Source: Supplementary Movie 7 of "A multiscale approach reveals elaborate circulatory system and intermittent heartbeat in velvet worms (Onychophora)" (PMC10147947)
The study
The authors describe the vessels, body spaces and heart of the Australian velvet worm Euperipatoides rowelli, using histology, electron microscopy, X-ray micro-tomography, 3D reconstruction and video of the heart in dissected animals.

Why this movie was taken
An animal anaesthetised with chloroform vapour was opened along the ventral midline in a dish lined with Sylgard, under physiological saline, with gut and slime glands pushed aside. After heart recordings, the piece of dorsal body wall containing the heart was separated from the rest of the body, removing its connection to the brain and ventral nerve cords. The heart is a tube running lengthwise along the dorsal midline, between two bundles of longitudinal muscle. Colour stereomicroscope video with no stain or fluorescent marker; colours are those of the tissue and lighting. Single view, shown at different magnifications in turn, so changes in apparent size may be changes of zoom. The recording rate given is 24 frames per second, but playback speed is not stated; many frames in the file are repeats. No clock, scale bar or labels; which end is anterior is not stated.

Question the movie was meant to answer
What does the heart do in a piece of body wall cut off from the central nervous system?

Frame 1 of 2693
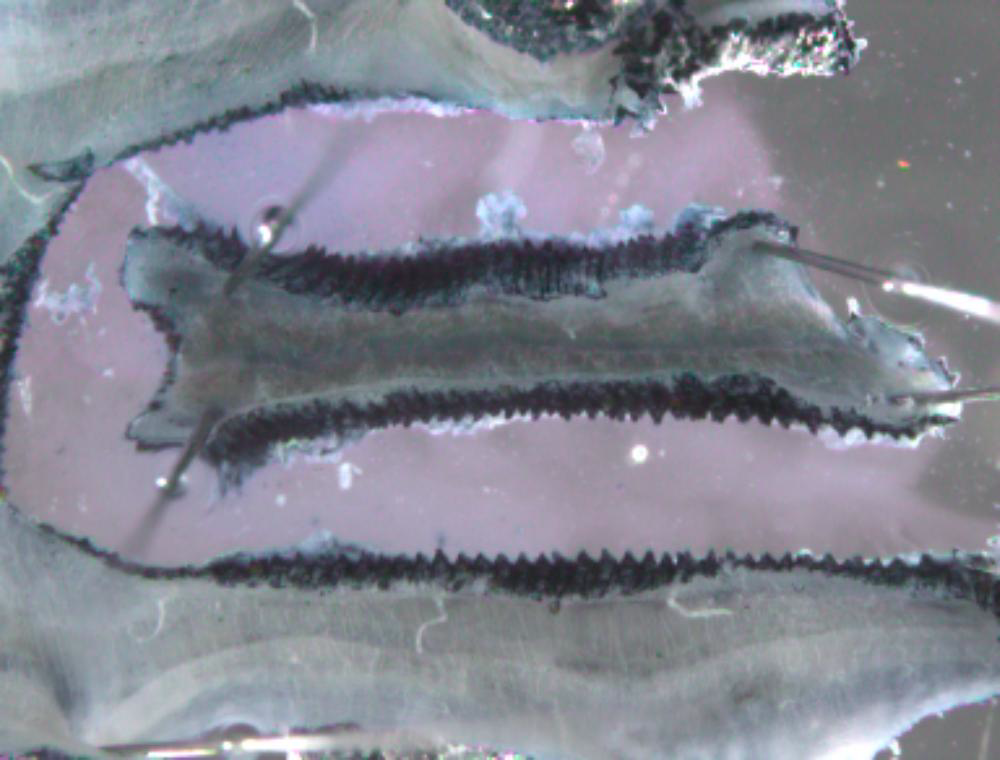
The heart here is a muscular tube along the dorsal midline, still attached to an excised strip of dorsal body wall and seen from its inner side. Velvet worms have an open circulation. In onychophorans generally, haemolymph enters the heart from the surrounding pericardial sinus through paired valved openings (ostia), and contraction of the tube's wall muscle drives it along the body, mainly forward. It then returns through the body spaces.

The strip is pinned at its corners and surrounded by bare dish, so the cut has separated it from the remaining body wall and, according to the background, from the brain and ventral nerve cords. Its toothed dark margins are the pigmented, ringed skin, folded or cut at the edges. Between them, the faint lengthwise band along the midline is probably the heart, flanked by paler longitudinal muscle, though its walls are hard to resolve at this magnification.

The experiment asks whether the heartbeat needs central nervous drive. Continued rhythmic contraction would place the pacemaker in the heart muscle or in nerve cells remaining in the strip, without telling these apart. Arrest would be harder to interpret, since chloroform or surgical damage could also stop the heart. One still frame cannot show whether it is beating.

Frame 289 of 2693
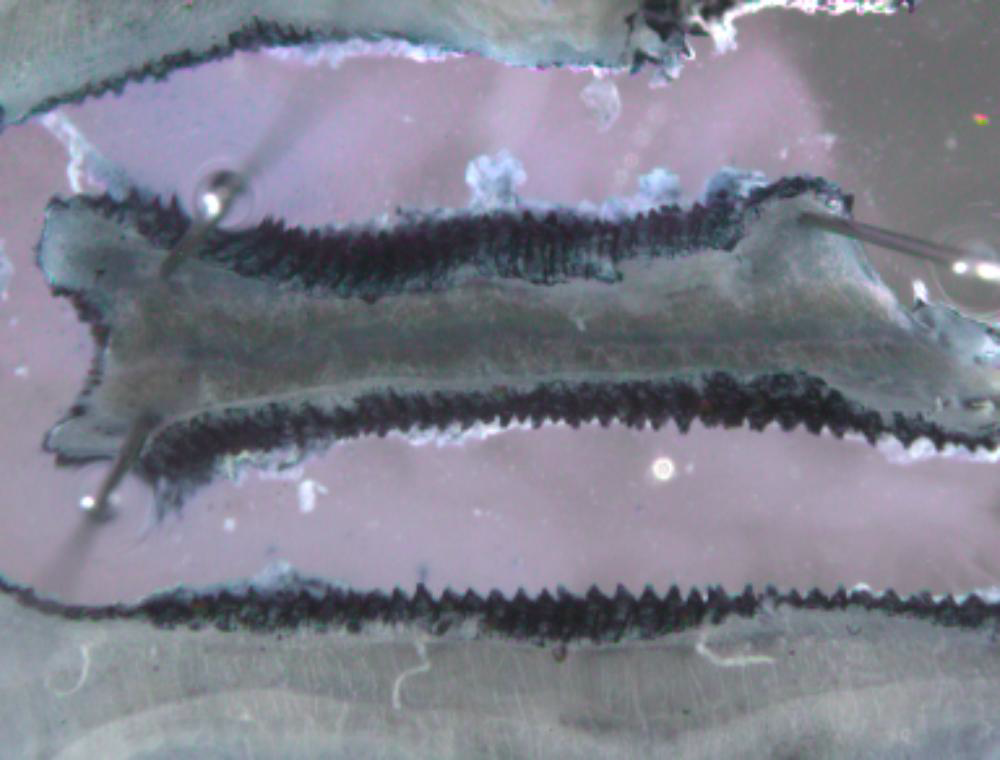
The heart is beating in the excised strip, with two weak but distinct contractions in this interval. The first starts about a second in and the second about eight seconds later, if playback is near real time. In each, the muscle bundles on either side of the midline draw slightly together and slide a little along the body, while the skin margins and pins move much less; all return to rest within about two to two and a half seconds. Between beats the tissue is still. The second beat overlaps the start of the zoom, but the bundles also move relative to the skin, so it is not just enlargement.

The heart wall itself is barely resolved here, so the beat shows mainly as its pull on the surrounding muscle. Because the movement is strongest beside the midline and recurs in the same form, the heart is its likeliest source rather than random twitching of body-wall muscle. A rhythm has therefore survived the loss of the brain and ventral nerve cords, which points to a pacemaker inside this piece, in heart muscle or in local nerve cells.

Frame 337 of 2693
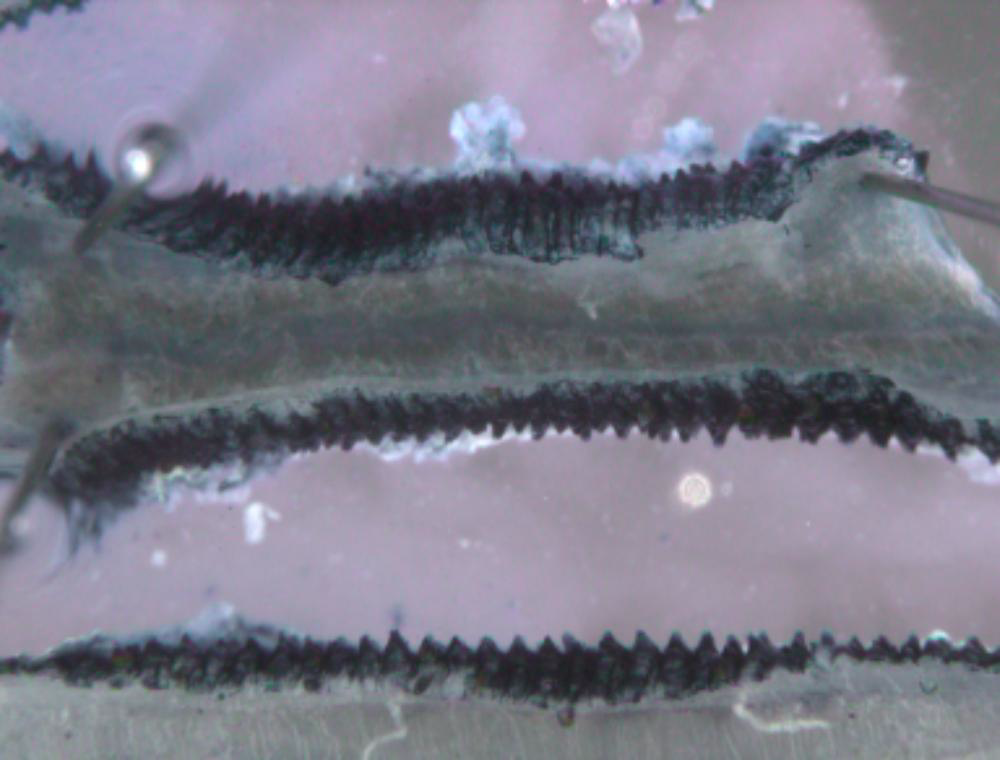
The heart rests between beats over this interval, about two seconds if playback is near real time. Skin margins, muscle and midline all enlarge together as the zoom increases, and once that enlargement is allowed for, the bundles neither approach each other nor slide along the body as they did in the two earlier beats.

The closer view does show the anatomy better. A darker band runs lengthwise between two browner strips, which fits the heart lying between its two bundles of longitudinal muscle. The band can be followed along much of the piece, so a long stretch of heart was probably kept, along with the pacemaker cells or local nerves that must be driving its rhythm.

With about eight seconds between the first two beats, a quiet stretch of this length is expected and does not mean the heart has stopped.

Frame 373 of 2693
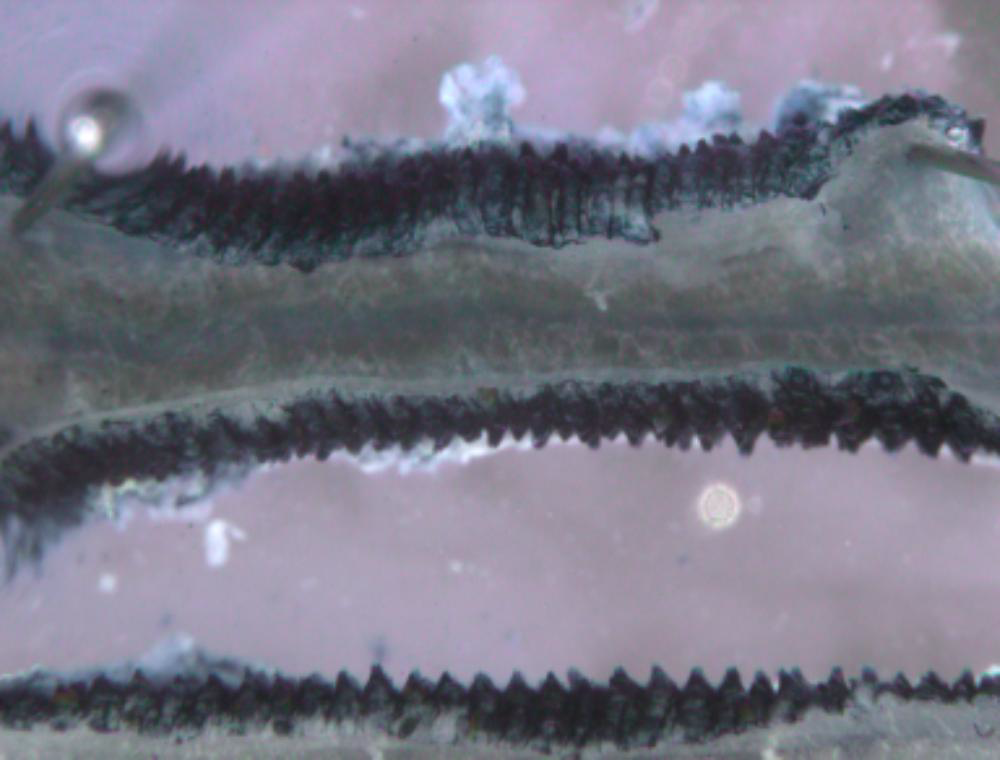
The heart is still in its resting phase. Its bundles, skin margins and pins spread apart together as the zoom continues, with no approach of the bundles toward the midline beyond that enlargement. Roughly four to five seconds have now passed without a beat, if playback is near real time, still less than the gap between the first two.

The closer view brings out fine pale lines crossing the muscle on one side of the darker midline band. They could be tracheae, the thin air tubes that supply onychophoran tissues, or muscle or connective-tissue fibres; this magnification cannot tell them apart. They keep their spacing apart from the enlargement, which is what a relaxed heart should leave behind. They also offer landmarks that should be tugged inward at the next contraction.

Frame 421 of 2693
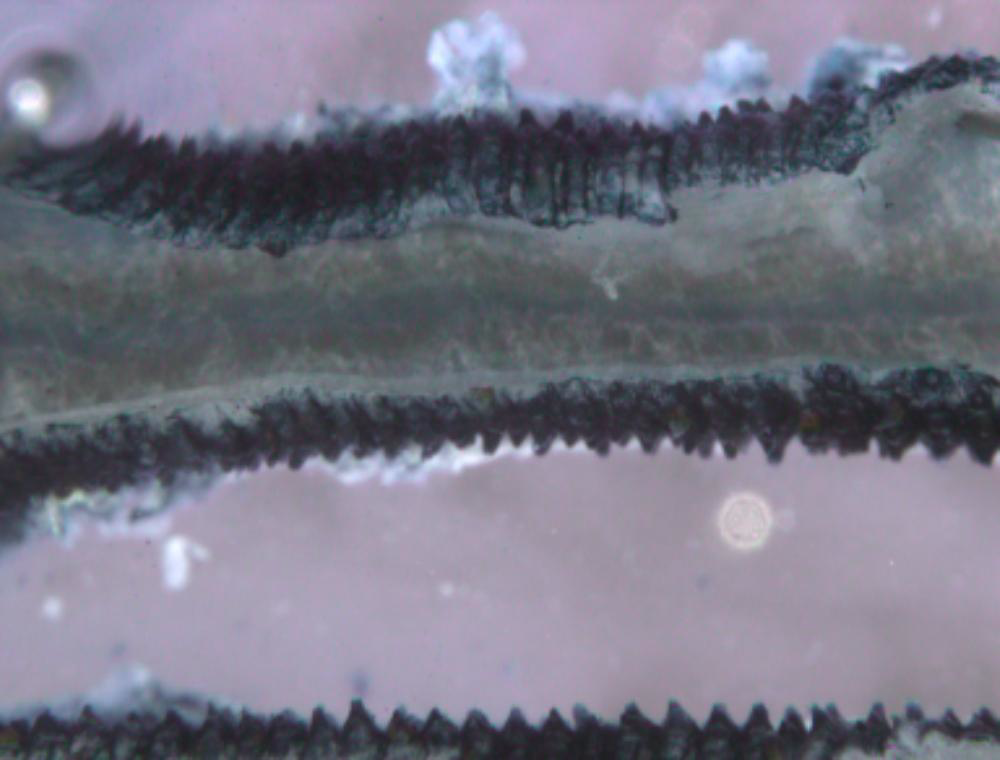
The heart and the muscle beside it remain at rest. The zoom pauses for about a second before starting again at the end, and during that pause the dark midline band keeps the same width between its two muscle bundles. The small pale tissue tag at the edge of the muscle stays put too.

At least six seconds have now passed since the second contraction ended, if playback is near real time, and the gap between the first two beats was about eight seconds from start to start. The pause is therefore already somewhat longer than the previous one. A slow, uneven rhythm would explain this, as local pacemakers running without outside control often vary from beat to beat. Failure of the heart would look the same so far, and only the next beat can separate the two.

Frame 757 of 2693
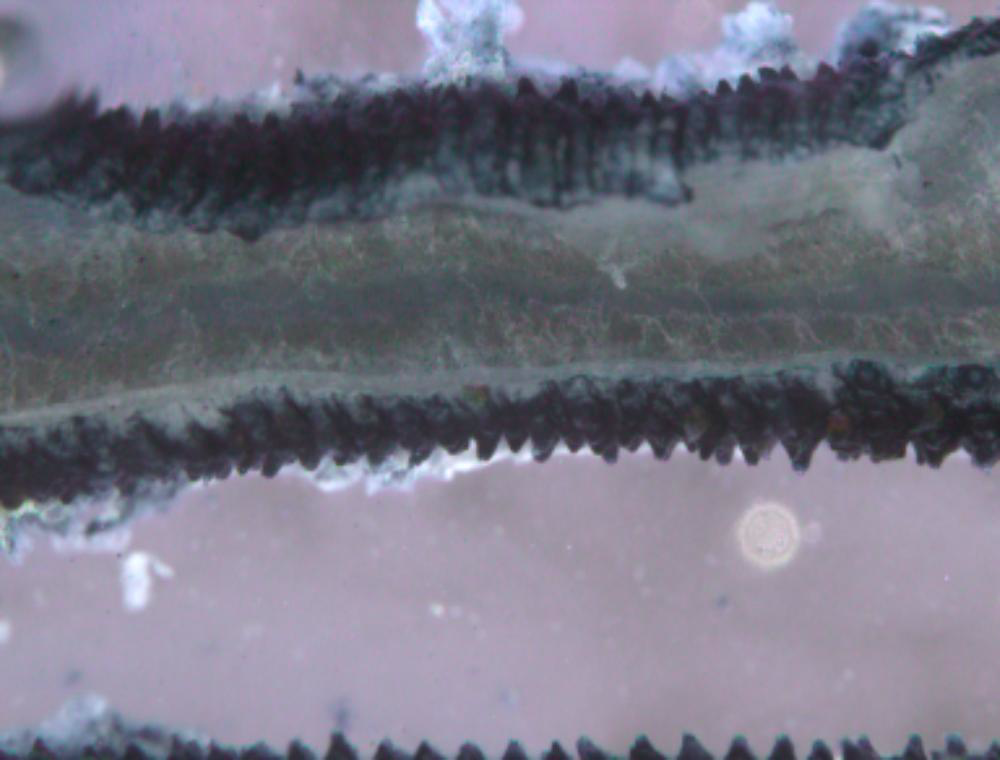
The heart beats once here, after a long pause. It stays relaxed for more than half of the interval. Then both muscle bundles draw toward the midline and slide along the body relative to the skin, the movement peaks after about one second, and the tissue returns to rest over the next one to two seconds, if playback is near real time. The bundles move by only a few per cent of their spacing, so comparing a few separated frames misses it. The previous beat began about sixteen seconds earlier, so the isolated heart is slow and uneven but has not stopped.

Late in the interval the focus moves from the cut skin to the muscle, resolving many fine, pale, wavy threads over both bundles and few over the darker midline. Their bright, loosely winding course makes tracheae more likely than muscle fibres, which should run straighter. In onychophorans, such air-filled tubes carry oxygen directly to tissues. They are fine landmarks for the heart's pull.

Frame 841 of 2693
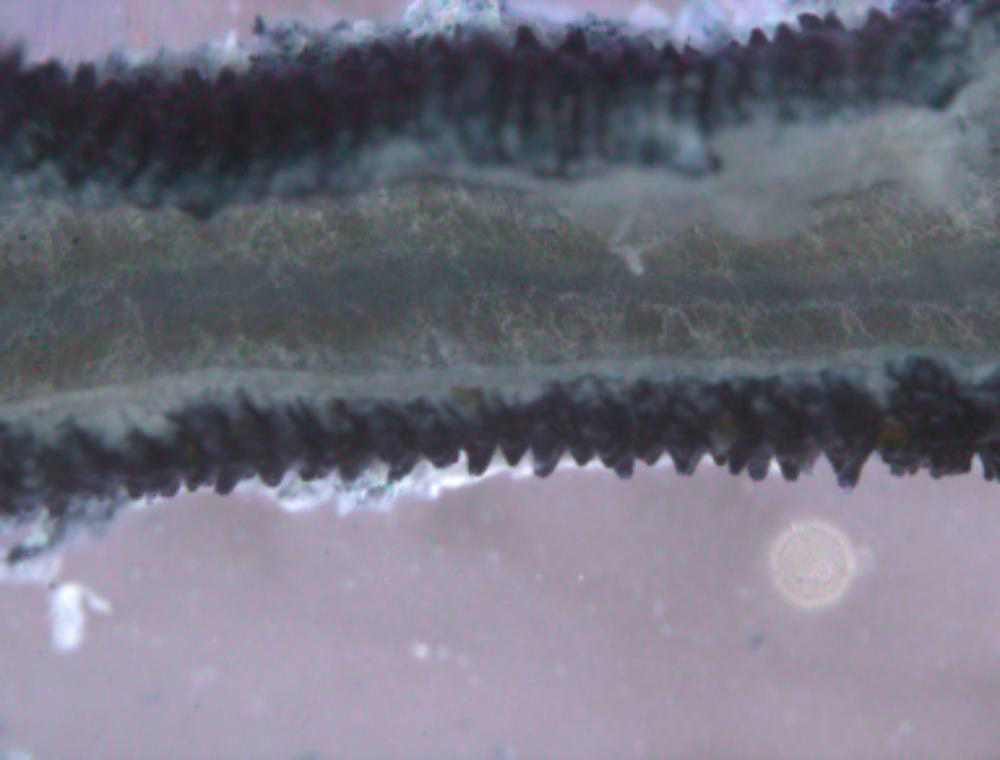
The heart rests for most of this interval and then begins to contract at its very end. For roughly the first half the magnification is steady, and the midline band keeps its width while the fine wavy threads, probably tracheae, hold their pattern. The zoom then resumes and spreads threads, tissue tag and skin together.

In the last half second or so, if playback is near real time, the two muscle bundles start to converge on the midline and slide along the body faster than the zoom alone would carry them. The last frame therefore catches the heart partway into a contraction. It begins about nine seconds after the previous one, close to the first interval of the movie and much shorter than the second. The threads over the bundles are carried along, as expected if the heart wall pulls on the tissue attached beside it.

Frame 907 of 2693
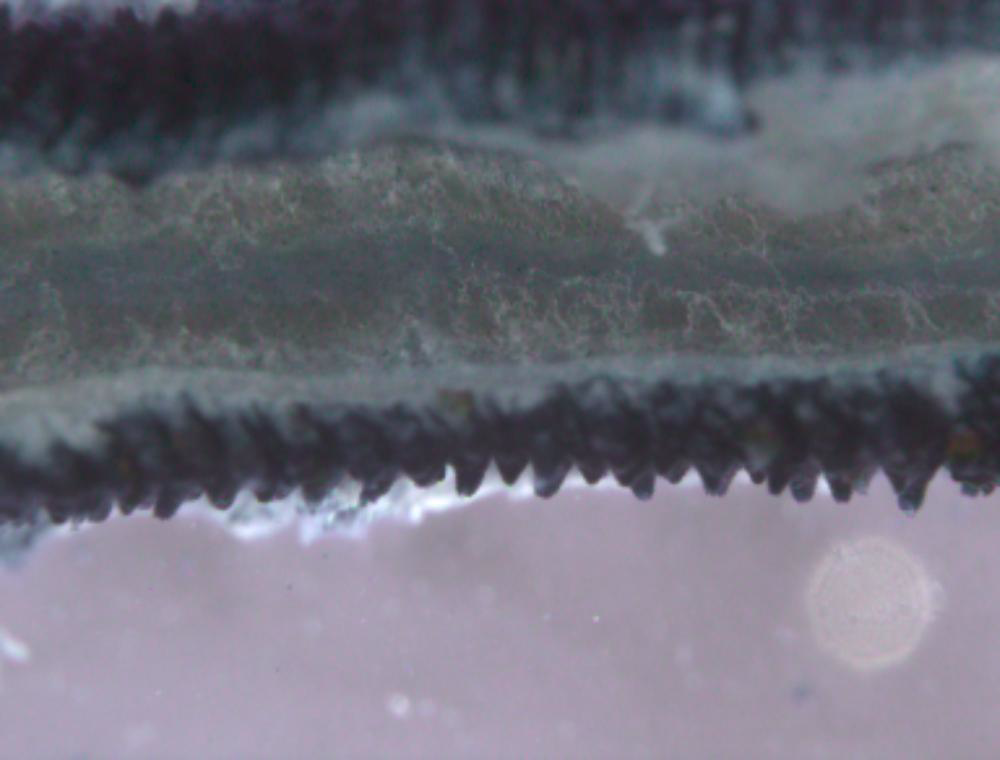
The heart completes the contraction it had just begun. The muscle bundles come closest together about half a second into this interval, then ease apart, reaching rest after about another one and a half seconds, if playback is near real time. Part of the relaxation falls in a brief stretch of steady magnification, where the bundles and their threads slide back while the skin papillae stay in place, so zoom cannot explain it. Contraction is quicker than relaxation, as expected if active shortening is followed by slower elastic recoil.

The sharper view shows how the fine threads lie around the heart. Along part of one side, a thread follows the border between the heart and its muscle bundle, with wavy side branches running out over the muscle, and a few fine threads appear to reach across the midline band. This branching supports tracheae over muscle fibres, and probably means an air supply to the bundle and perhaps to the heart wall.

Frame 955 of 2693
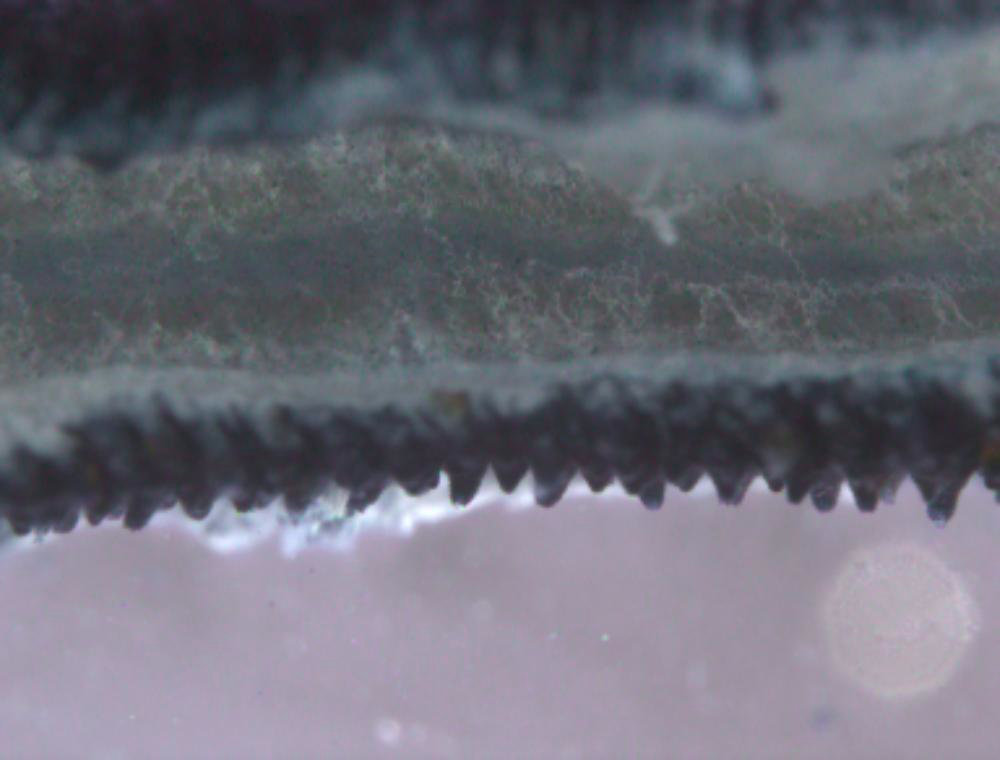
The heart rests after its last contraction over this interval, about two seconds if playback is near real time. Small zoom steps at the start and end enlarge heart, muscle and skin papillae together. Between them the magnification is steady, and the midline band keeps its width between its muscle bundles, with no residual creep, so the wall had finished relaxing by then.

One fine thread, probably a trachea, is a particularly useful marker because it runs obliquely across the midline band from one bundle to the other. If it is attached to the heart wall or to both bundles, a contraction should displace it and bring its ends closer together. It keeps its kinks and its position here, which gives its resting layout for comparison with the next beat.

Stillness lasting little more than a second is short for a heart whose beats so far have begun eight to sixteen seconds apart.

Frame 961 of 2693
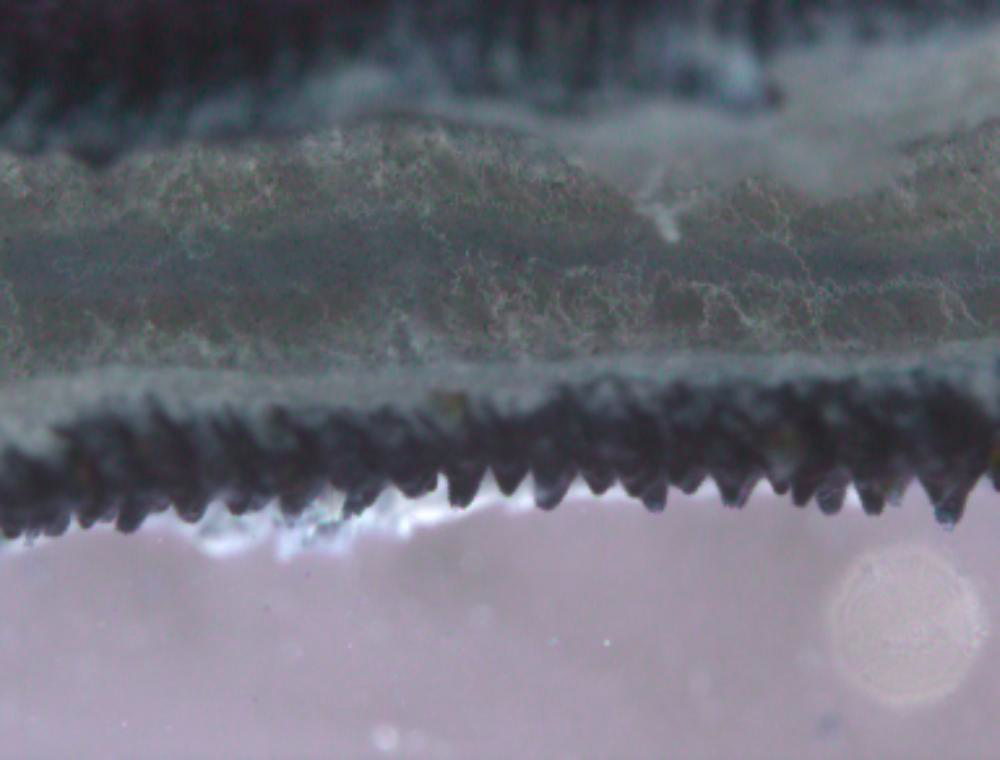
The heart stays relaxed in this very short interval, about a quarter of a second if playback is near real time. The small outward shift of the skin papillae is another zoom step: the heart, both muscle bundles and the skin margin all spread by about the same small proportion, so the body-wall muscle has neither shortened nor been stretched.

The oblique thread across the midline band, probably a trachea, keeps its kinks, and the thread along the heart's border keeps its course, so nothing is visibly pulling on the heart wall. So brief a sample falls well inside the pause between two of its slow beats.

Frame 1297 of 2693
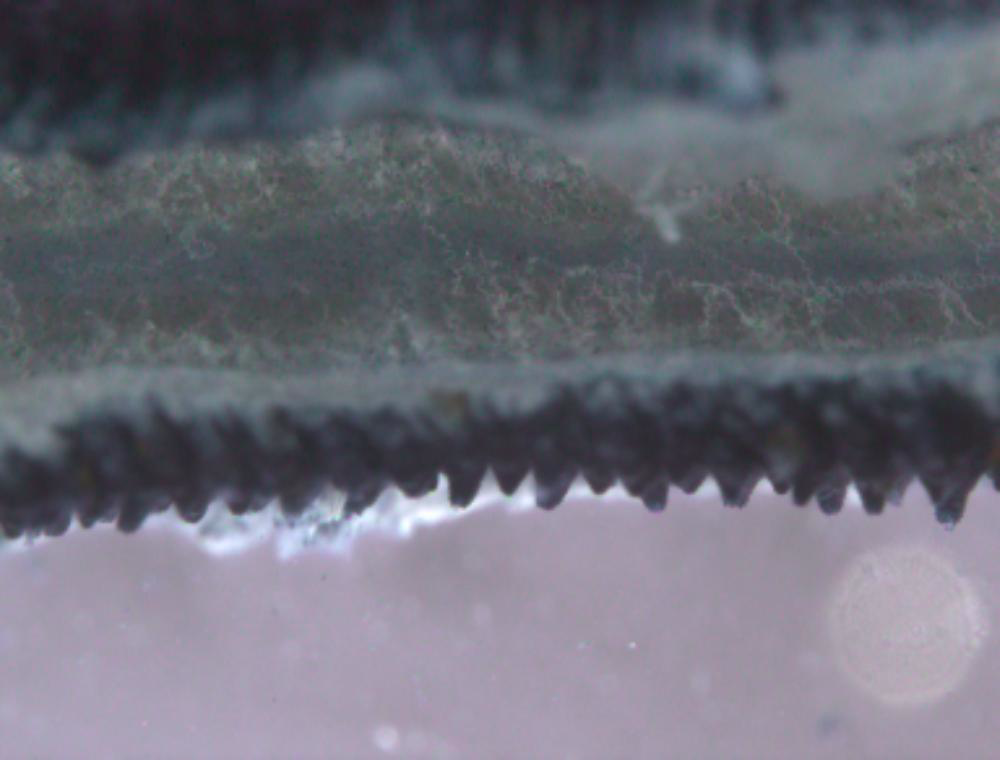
The heart beats once in this long steady stretch, about fourteen seconds if playback is near real time. It rests for the first seven seconds or so, while a small shift carries the whole field, skin included, and so is not a beat. Then both muscle bundles draw toward the midline and slide along the body, reaching full excursion in about a second and relaxing over roughly two more. The skin margin beside them barely moves, and the movement is greatest next to the heart. The oblique thread across the midline band is carried with it.

Because magnification is constant here, this is a clearer view of a contraction than the earlier ones. It starts about thirteen seconds after the previous beat. A rhythm that continues without the central nervous system fits two known arrangements. In lobsters the heart is neurogenic, driven by nerve cells (PMC11816307), and in horseshoe crabs those cells lie on the heart itself. In fruit flies the heart muscle has its own pacemaker (PMC6767493). The movement alone cannot tell which applies here.

